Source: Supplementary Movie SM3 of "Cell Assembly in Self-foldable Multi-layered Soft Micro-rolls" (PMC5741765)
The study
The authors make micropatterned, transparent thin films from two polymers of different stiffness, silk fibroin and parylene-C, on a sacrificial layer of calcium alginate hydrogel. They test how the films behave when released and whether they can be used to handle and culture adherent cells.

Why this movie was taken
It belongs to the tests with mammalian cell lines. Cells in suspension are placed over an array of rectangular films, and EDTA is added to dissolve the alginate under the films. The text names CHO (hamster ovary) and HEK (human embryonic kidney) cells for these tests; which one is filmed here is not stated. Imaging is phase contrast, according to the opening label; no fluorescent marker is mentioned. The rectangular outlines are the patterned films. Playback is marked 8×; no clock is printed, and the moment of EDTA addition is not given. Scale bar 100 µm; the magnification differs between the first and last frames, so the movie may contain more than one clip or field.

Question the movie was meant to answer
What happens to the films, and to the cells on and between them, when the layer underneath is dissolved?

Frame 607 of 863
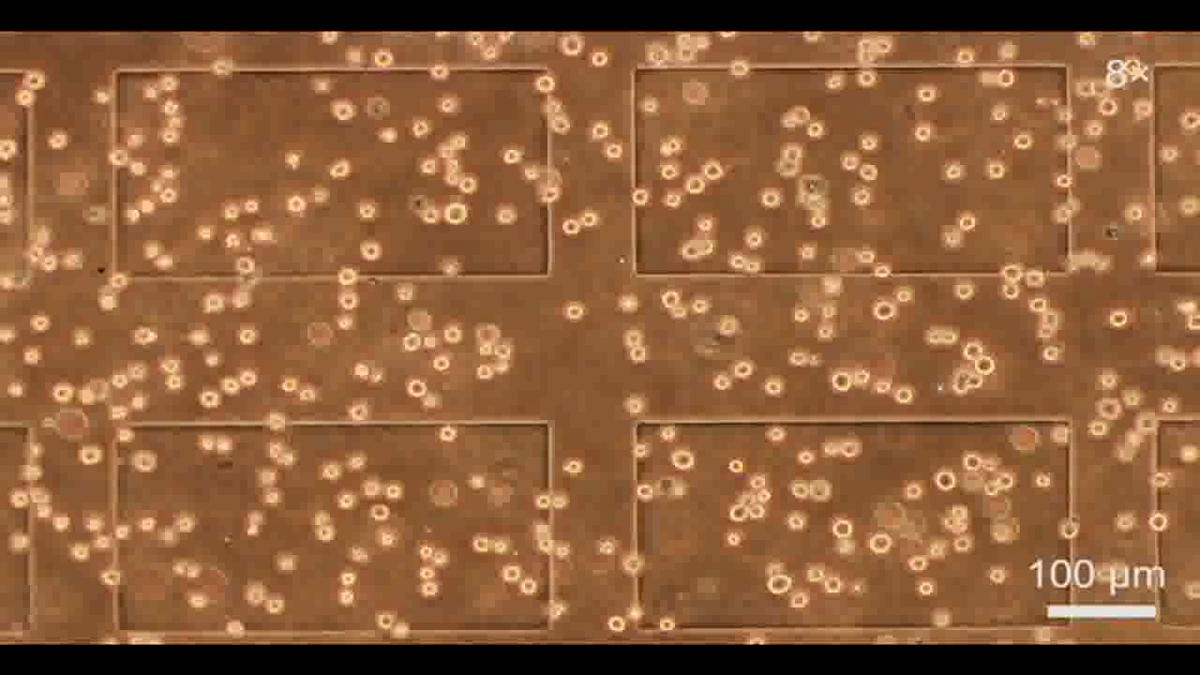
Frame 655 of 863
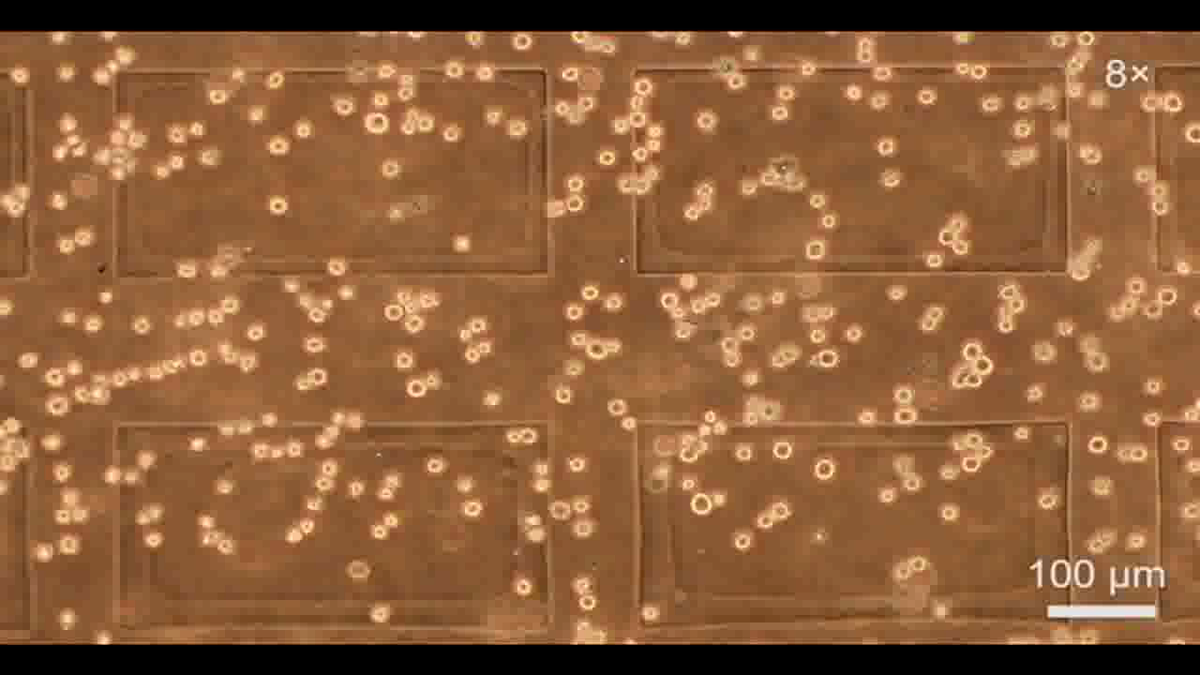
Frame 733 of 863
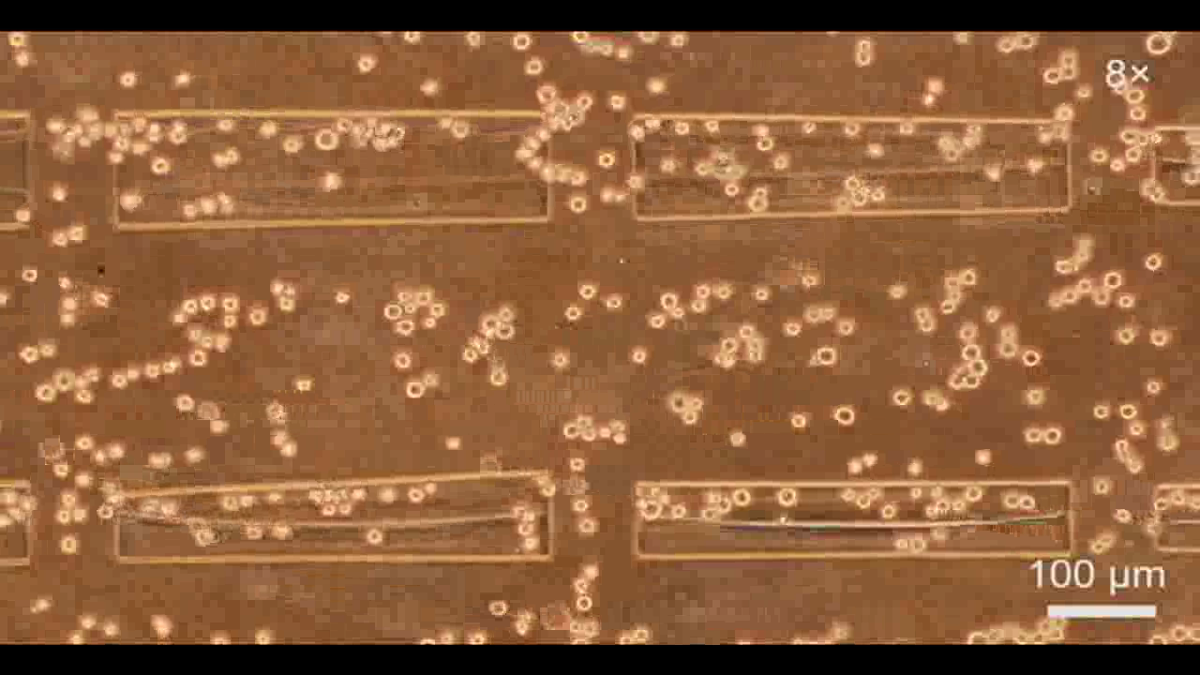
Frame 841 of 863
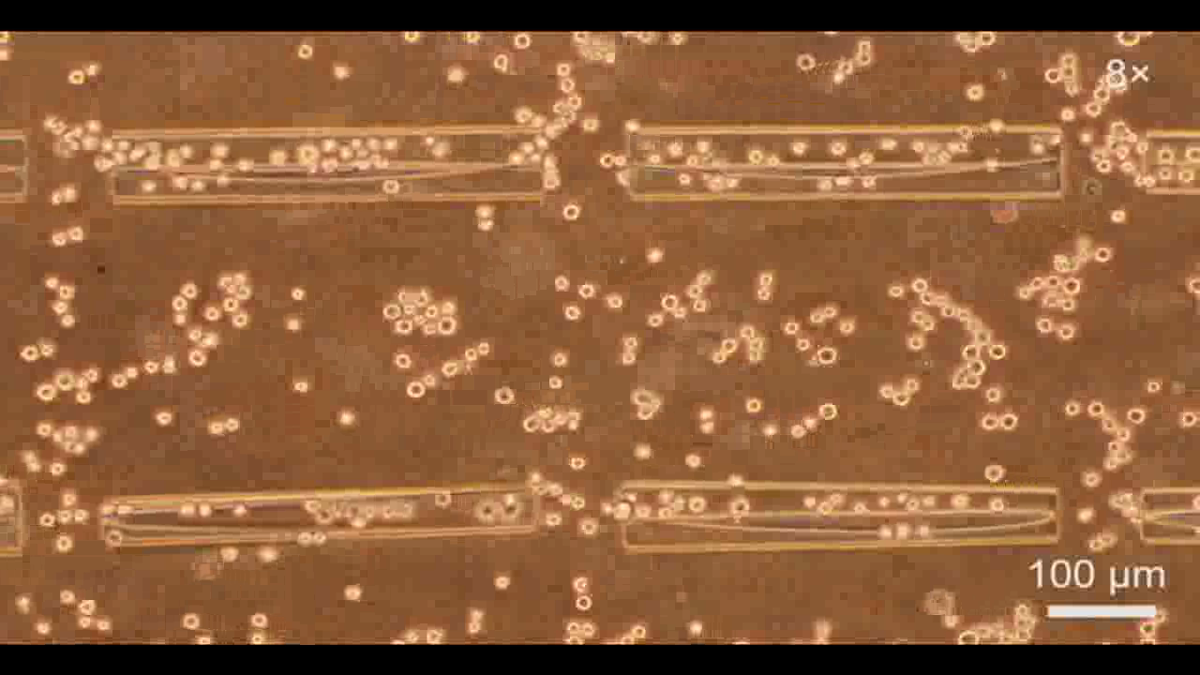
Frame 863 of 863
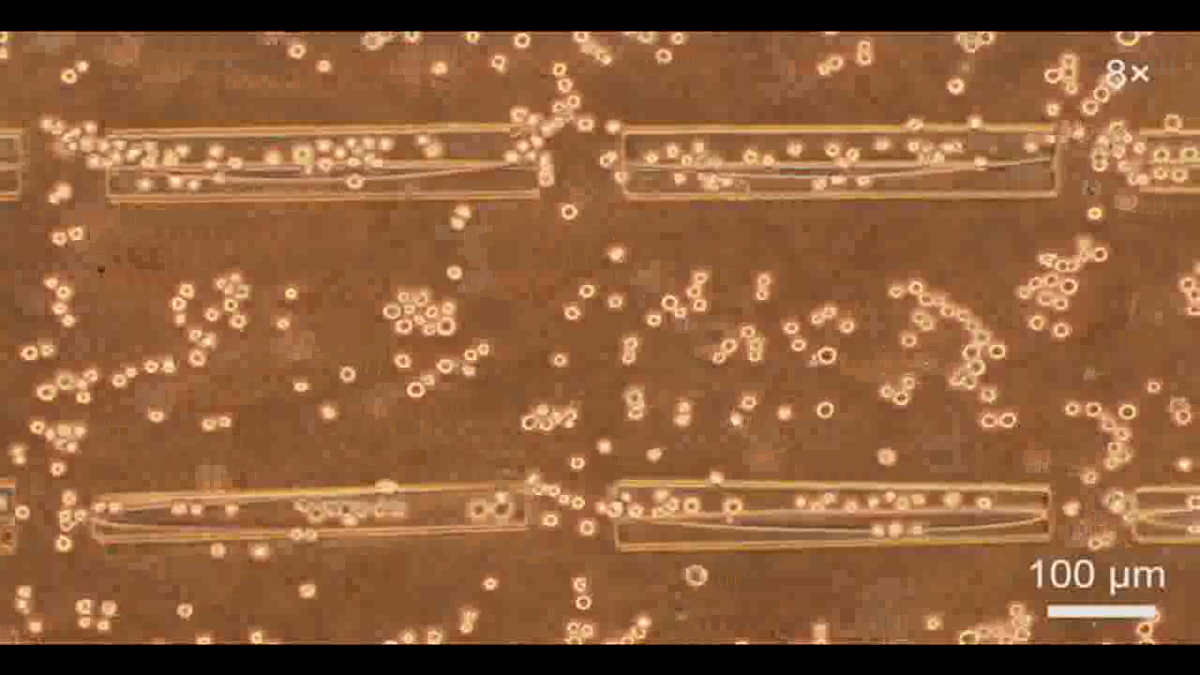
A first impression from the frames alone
The vacated film footprint is a slippery lane: cells glide along it while neighbouring gap cells stay put. Seen: after the film edge sweeps inward, several bright, filled-looking round cells move left, parallel to the roll. One series covers very roughly 100–150 µm by the clip's bar between about 739 and 813. Most lie on the strip the film used to cover. Ring-shaped cells just beyond the old border, including a large one and the arc of touching cells, hardly move. Cells only a few diameters apart therefore differ in mobility, and the boundary nearly matches the former film edge. Inference: the bottom that lay under the alginate may hold cells less well than the gap, or dissolved alginate may cushion them. Their filled phase look suggests a slightly higher focal plane. A stream beside the roll is the main rival. The notes describe a drifting cell that brushes past others, but do not link mobility to the footprint.

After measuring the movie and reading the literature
Cells slide where the film used to be
After a thin film curls up, loose cells on the patch of glass it used to cover keep sliding slowly, while cells on the glass beside it mostly slow down and some stop, probably because the uncovered patch grips cells less well.

Two things limit this report. Adhesion itself was not measured, and beads at cell height, the direct test for a local stream, are absent. The second clip supports the reader's description; the first clip supports it only in part.

When a film curls it bares the patch that lay over its alginate. In the second clip, between frames 739 and 811, 21 of 23 tracks on such patches moved more than 20 px left, against about 30% of 69 in the gap. All five film sides that had footprint tracks agree, with 2-8 tracks each. Ring-shaped cells slide as well as filled ones, and speed climbs gradually across the old border. In the first clip footprint cells again move further, 9.1 against 1.1 px, but slowly and mainly across the rolls, and fast movers are no commoner there.

Why? Fresh footprint cells mostly start faster than fresh gap cells, so I compared tracks with the same starting speed. Those starting at 6-12 px per 12 frames had fallen to 4.1 in the gap and stayed at 10.5 on the footprint 60 frames later. The two faster groups agree. Altogether 8 of 22 gap tracks stopped and 0 of 18 footprint tracks did. The glass beside the film thus slows cells more. Most gap tracks had not fully stopped, so "stay put" is too strong for new arrivals.

A likely cause is in the authors' own data. In SM1 the alginate label leaves a faint rectangle of the film's shape in 2 of 2 whole films, about 15% of the starting signal, with none in the gap; Fig. S3d shows it too. The label may outlast the alginate, and SM1 has no cells. Fibronectin was added before release, so by inference the gap was coated and the covered glass was not. Cells do not hold to plain calcium alginate (PMC3411729). Residue and missing fibronectin cannot be told apart here.

Some evidence points elsewhere. Footprint cells look more filled towards the middle and may ride higher in a sheared current. Cells over the films already moved more before folding, although the film top was fibronectin-treated. The contrast was absent in frames 691-739.

The paper reports the residue but not, in what I read, the sliding cells. The finding is a modest new case of alginate's known poor hold on cells, useful to those who release films over living cells. Staining the residue beneath tracked cells, with and without fibronectin, would settle the cause.

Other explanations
1. Height in a sheared current, 20%. Footprint cells may ride higher, including on a soft residue. For: filled look increases with depth inside the border, and speed is a ramp. Against: the contrast holds within ring-only (12 vs 43) and filled-only (16 vs 19) cells, and look adds nothing once position is known (t=0.5). Phase look measures height poorly, so this is not excluded.

2. A stream confined to the strip, 8%. Against: cells starting at the same speed in gap and footprint diverge afterwards. For: new footprint arrivals mostly started faster (about 26-40 px/12 fr in 9 of 10) than new gap arrivals (3 of 10 above 20), so flow over the two need not be equal. No beads.

3. Fresh against long-settled cells, 4%. For: recently appeared gap cells move more than resident ones (27 vs 2 px, 739-811). Against: among fresh arrivals 5 of 10 gap and 0 of 10 footprint tracks stopped, final speed 2.4 vs 16.6, P=2e-4.

4. Tracking or video artefact, 3%. Image jumps every 12 frames fit video keyframes; 12-frame steps were used and motion is plain by eye.

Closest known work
PMC3411729 (opened, passages), nearest: cells do not adhere to intact calcium alginate; a plain alginate underlayer is used for its anti-adhesion property and melted with EDTA. Same material and property. Different: cells are released from above; the bottom left behind is not mapped.
PMC5741765 (source, opened): residual label on the footprint; no cell mobility.
PMC5852161 (opened, passages): folding parylene plates on alginate, surround made non-adhesive with MPC, so the reverse contrast.
PMC11843539 (opened, passages): later micro-rolls on Ca-alginate; passages read do not treat the footprint.
PMC9933534 (diffusio-osmosis): seen as a search result only.
Left as new: loose cells slide more on the vacated footprint than beside it, with a graded edge, in the same minute the film leaves.

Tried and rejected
Sharp step at the border: rejected, it is a ramp. Filled look as the cause: no independent effect. My earlier statement that gap and footprint arrivals start at comparable speeds was wrong for fresh arrivals; it was replaced by the matched-speed test. Outward drift from the roll axis in clip 1: seen in 32-frame windows but lost on the upper side when all tracks are pooled (41% outward). Roll edges moved by only a few px in most rolls, so pushing by the roll is unlikely. The SM1 red values come from compressed video and are not calibrated amounts of alginate.

